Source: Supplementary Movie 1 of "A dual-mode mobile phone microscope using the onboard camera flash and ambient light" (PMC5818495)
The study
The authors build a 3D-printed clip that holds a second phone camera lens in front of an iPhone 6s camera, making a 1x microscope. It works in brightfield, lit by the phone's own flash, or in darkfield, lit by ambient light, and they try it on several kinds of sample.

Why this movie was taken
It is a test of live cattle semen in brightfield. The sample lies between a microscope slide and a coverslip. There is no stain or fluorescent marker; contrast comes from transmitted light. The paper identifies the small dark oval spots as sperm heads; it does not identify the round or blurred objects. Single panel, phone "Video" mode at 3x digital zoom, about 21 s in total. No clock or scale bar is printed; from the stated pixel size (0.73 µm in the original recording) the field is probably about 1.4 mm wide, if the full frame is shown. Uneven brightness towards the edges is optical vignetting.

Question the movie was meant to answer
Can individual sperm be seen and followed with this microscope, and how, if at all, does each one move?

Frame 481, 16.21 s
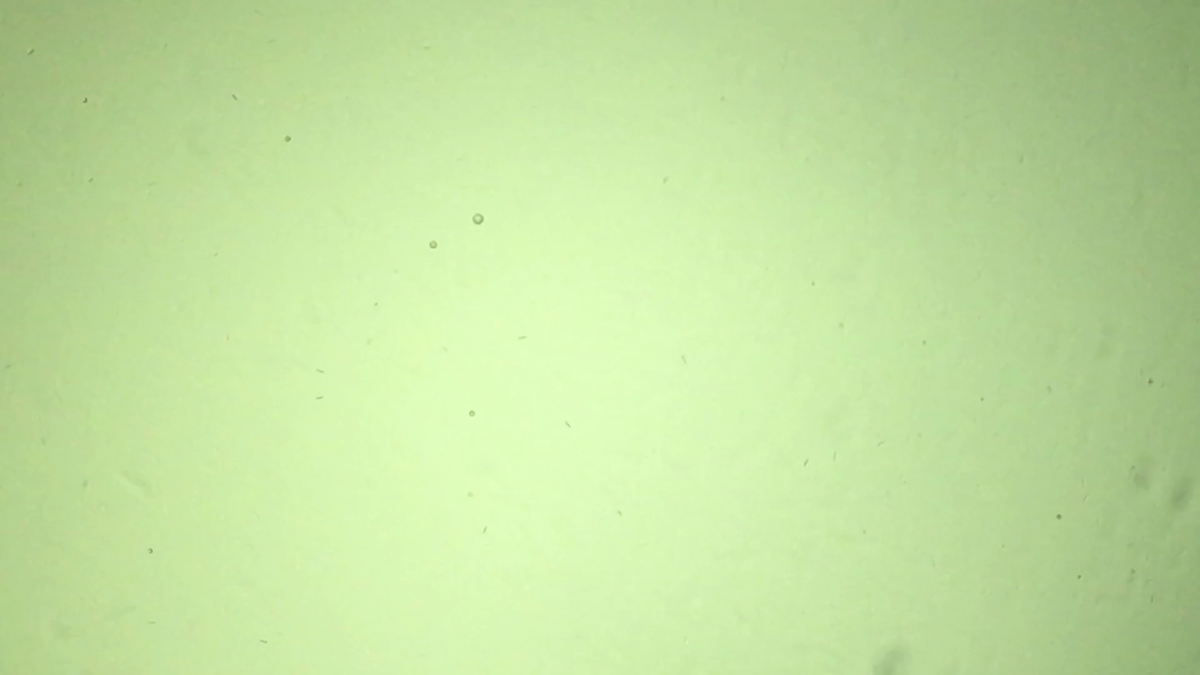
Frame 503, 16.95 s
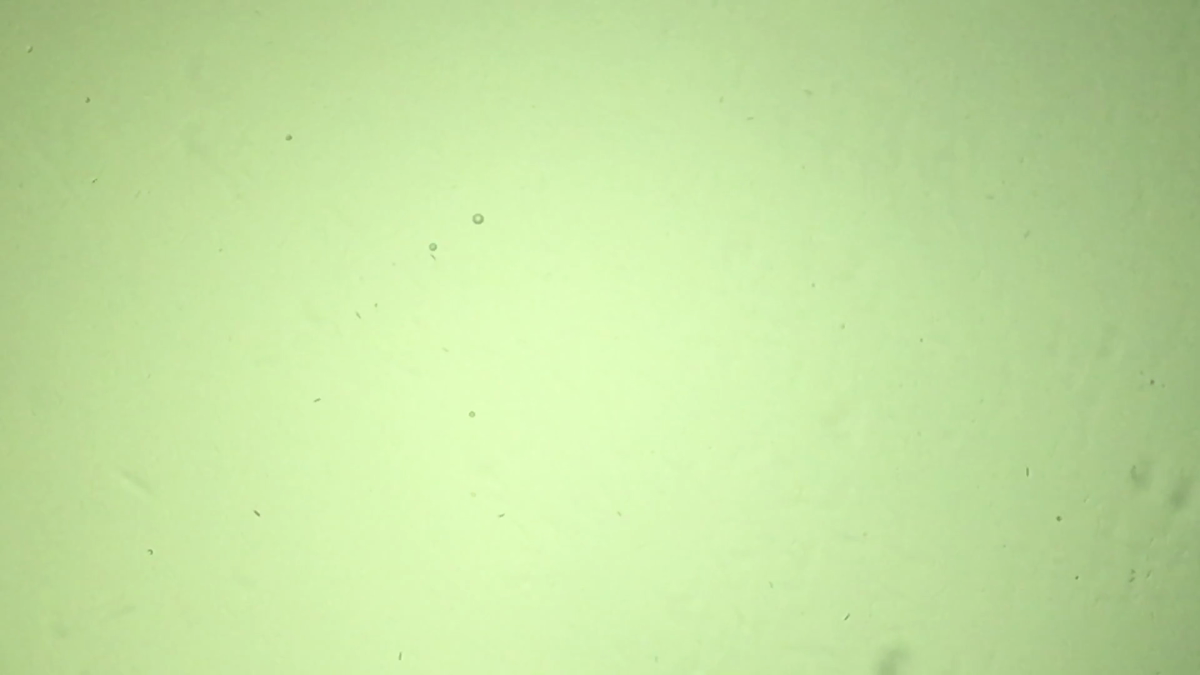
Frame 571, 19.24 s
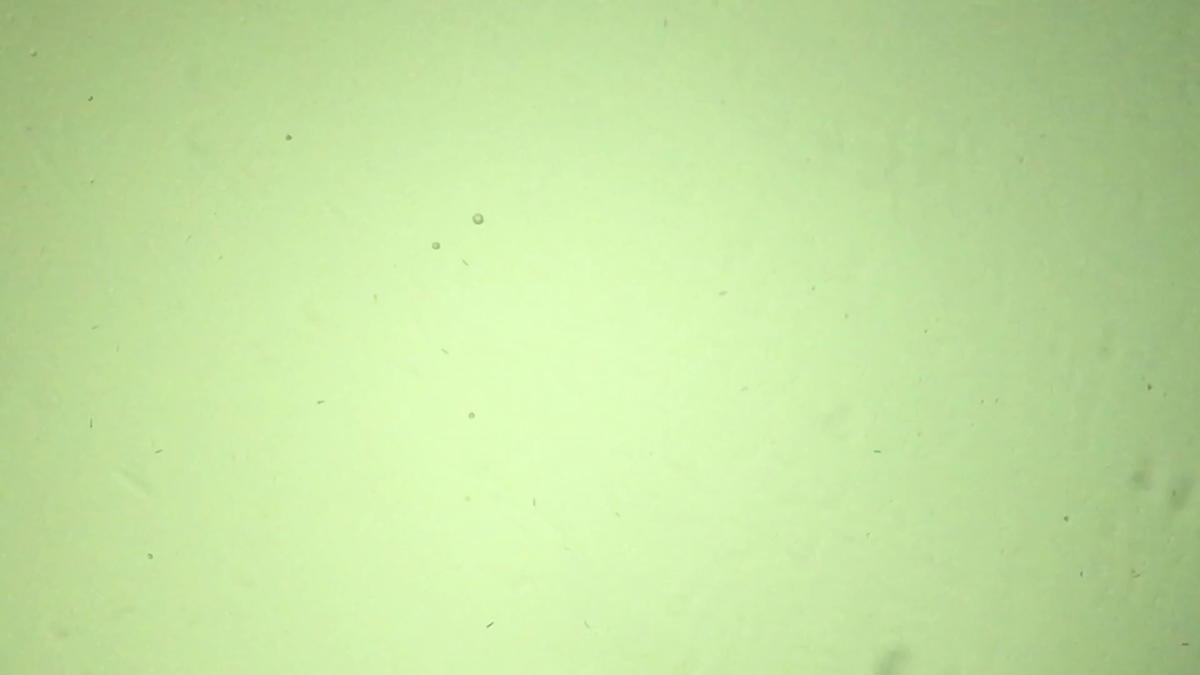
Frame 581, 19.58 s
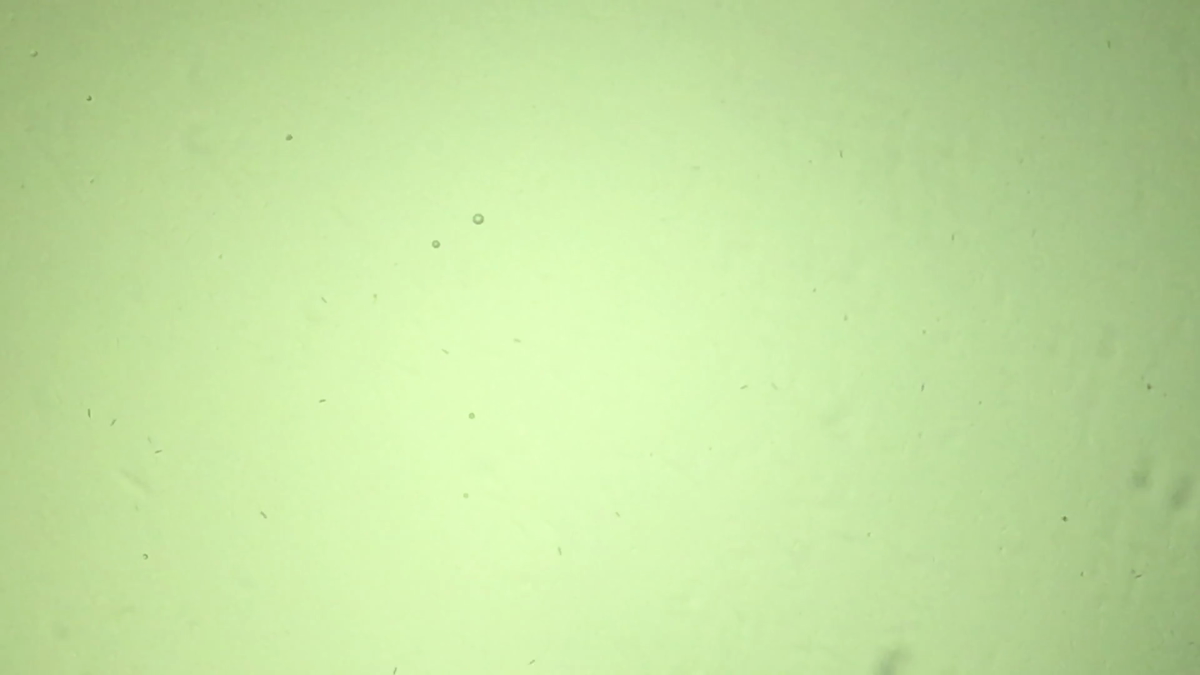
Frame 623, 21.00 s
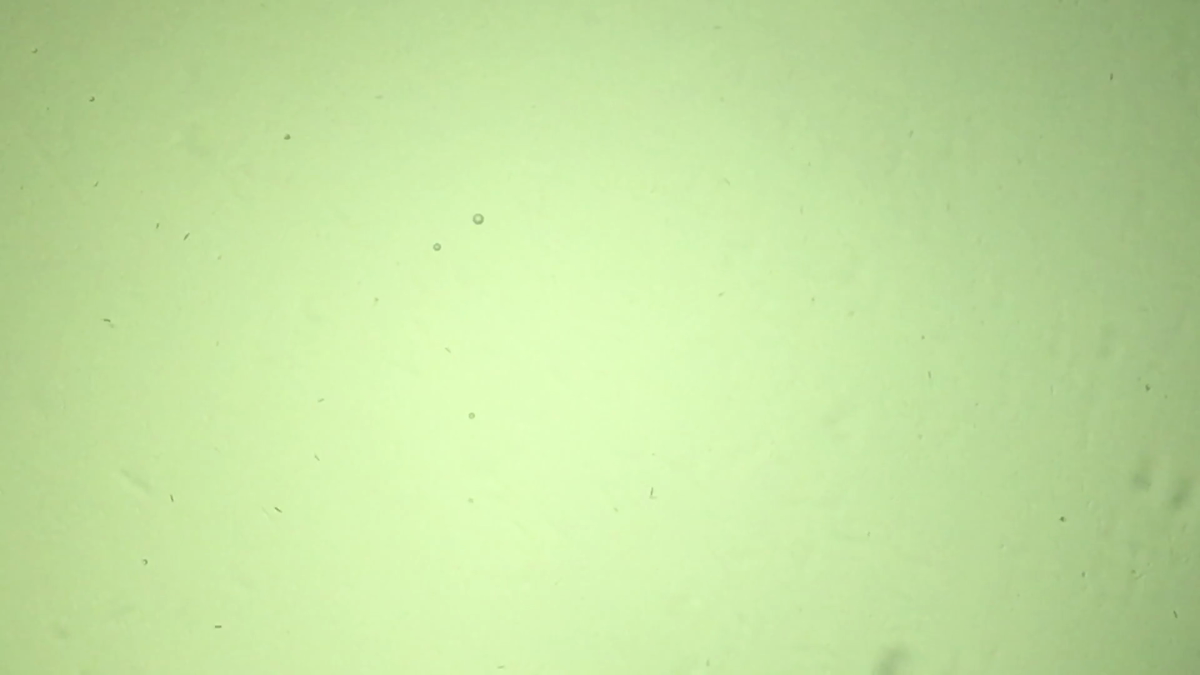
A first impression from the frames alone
A held spot jumps about 12 µm and returns about 1 s later, like a recoiling or two-position tether. Notes 16 and 18 recorded two separate shifts of this spot. Linked across the close-ups, they look like one excursion: the spot moves about 12 µm between 18.57 and 19.18 s, stays displaced through 19.58 s, and by 19.78 s is back within a few µm of its start. Its partner shows no matching jump and return. An earlier burst of about 12 µm between 4.19 and 4.79 s was not reversed. Uniform flow or Brownian motion would not give a local, abrupt out-and-back step. My inference is a live sperm caught by its tail or midpiece whose flagellum flips between two bent states, or an elastic attachment stretched and released. A swimmer pushing it and a return wake is less likely but possible. Distances are approximate and depend on the estimated scale.

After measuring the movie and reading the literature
Drifting speck in semen makes one brief loop
One small, nearly round speck in live bull semen moves about 12 µm and comes back within about a second; it was drifting rather than held, and a brief shove by nearby sperm is the likeliest cause, though no pusher was seen.

The pusher was not found for this event, so its cause remains inferred. No in-focus swimmer touches the spot at either of the two steps, and image activity around it is not raised when it moves fast (AUC 0.42-0.61, none significant).

What is seen is one excursion of one spot. Tracking gives 9.7 px between frames 551 and 569 and 9.0 px back between 581 and 587, ending 2.3 px from the start, and also the earlier unreversed shift. It climbs 11-12 µm over half a second, waits, and returns in about 0.2 s. The neighbour 87 µm away hardly moves, and the median of 24 long tracks moves at most 0.3 px. The loop is the largest of those 24; three others reach 7-8.4 px.

The tether reading is not supported. The spot wanders a net 38 µm and keeps drifting after its return. Its image is compact (aspect 1.30, against 2.96 for mostly swimming heads, a figure blur may inflate), though a head seen end-on could look the same. Other bursts do not reverse, so there are no two stable positions.

A passive body briefly shoved fits better. In the darkfield movie, 9 of 47 drifting round bodies loop by at least 7 px, and 1 of 29 stationary ones. Frames of the two largest loops show heads and tails against or beside the body, but tails are common there, so I tested timing. Fast moments coincide with more motion 9-20 px away in 38 of 46 bodies (mean AUC 0.636, time-shifted null 0.485±0.027), and not at 40-60 px (16 of 38). That supports a local cause for those bodies. The same test in brightfield gives 6 of 12, and fast moments are no nearer detected swimmers over 14 tracks. Hidden tails and defocused cells may explain this null, but I cannot show that.

A flashing object, probably a sperm head, lingers about 50 µm away and seems to move opposite to the spot during the return. It does not do so on the way out, and positions correlate positively overall (y 0.37, x 0.70), so a steady mechanical link is unlikely.

The paper does not discuss this spot. Its colour-coded rendering (Fig 5b, Movie 2) draws its trail and end patch without comment, and the text warns about debris. Loops and jumps of passive particles among flagellates are documented in algae (nearest paper). What is left is one possible example in bull semen, of low interest.

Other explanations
1. Sperm caught by tail or midpiece, flipping between two bends (about 0.08). For: quick return. Against: compact image, 38 µm drift, slow ramp out, no repeat of two positions. An end-on head cannot be excluded at this resolution.
2. Elastic strand anchored to glass, stretched and released (about 0.07). For: return faster than the outward leg. Against: no fixed rest point, continued drift.
3. Spot linked to, or swept by, one flashing object (probably a live sperm head) lingering about 50 µm below (about 0.08). For: during the return it shifts (+5.1,-10.8) px while the spot shifts (-2.1,+8.7), 581→589. Against: opposite motion in only 1 of 2 steps; over the outward step (539→571) both go up and right; over 31 frames with a clear detection y positions correlate weakly positively (0.37) and x 0.70, and the gap ranges from 36 to 55 px. Later neighbour moves of 4-6 px (599→603→605) leave the spot still. It is unseen at 583-587, so identity across the gap is unsure.
4. Camera motion, bulk flow, repeated frames: excluded as main cause.
5. Tracking swap (about 0.03): one continuous spot.
6. Self-propulsion or an unknown cause: the remaining about 0.09.
7. Brownian motion: ruled out by established physics at this size and time.

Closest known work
Nearest: PMC4992151 (opened by keyword passages). Microparticles among swimming Chlamydomonas show loop-like paths from far-field flow and rare entrainment jumps averaging 12.6 µm over about 1.5 s. Same: episodic loops and jumps of similar size near flagellates. Differs: alga, 1 µm beads, swimmer identified; jumps there are not returns. What is left as new is only one example in bull semen, with no swimmer identified.
PMC10723115 (opened by keyword passages): general theory of a passive tracer among swimmers.
PMC4354980 (opened by keyword passages): mouse sperm loosely tethered, spinning and releasing; nearest to the tether idea, with tails resolved.
PMC11509676 (not opened, abstract opening): colloids among bacteria.
Searches for passive bodies moved by sperm found nothing matching; this is limited searching of open papers.

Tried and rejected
The darker spot at (1060,518) as target: shifts do not fit. Proximity of in-focus swimmers to fast moments in Movie 1: no relation. Raised local activity at this spot's fast moments: none. Steady coupling to the flashing neighbour: opposite motion in 1 of 2 steps, positive correlations overall. A flashing cell 40-44 px away fades as the 4.2-4.8 s burst occurs: one case, not tested further. Some time-shift nulls in a check returned NaN (Movie 1 pooled at 8-20 and 20-40 px; Movie 3 at 20-40 and 40-60 px), so their p values are not used. Shape for one comparison track failed (NaN). No positive control for defocused cells in brightfield was possible.

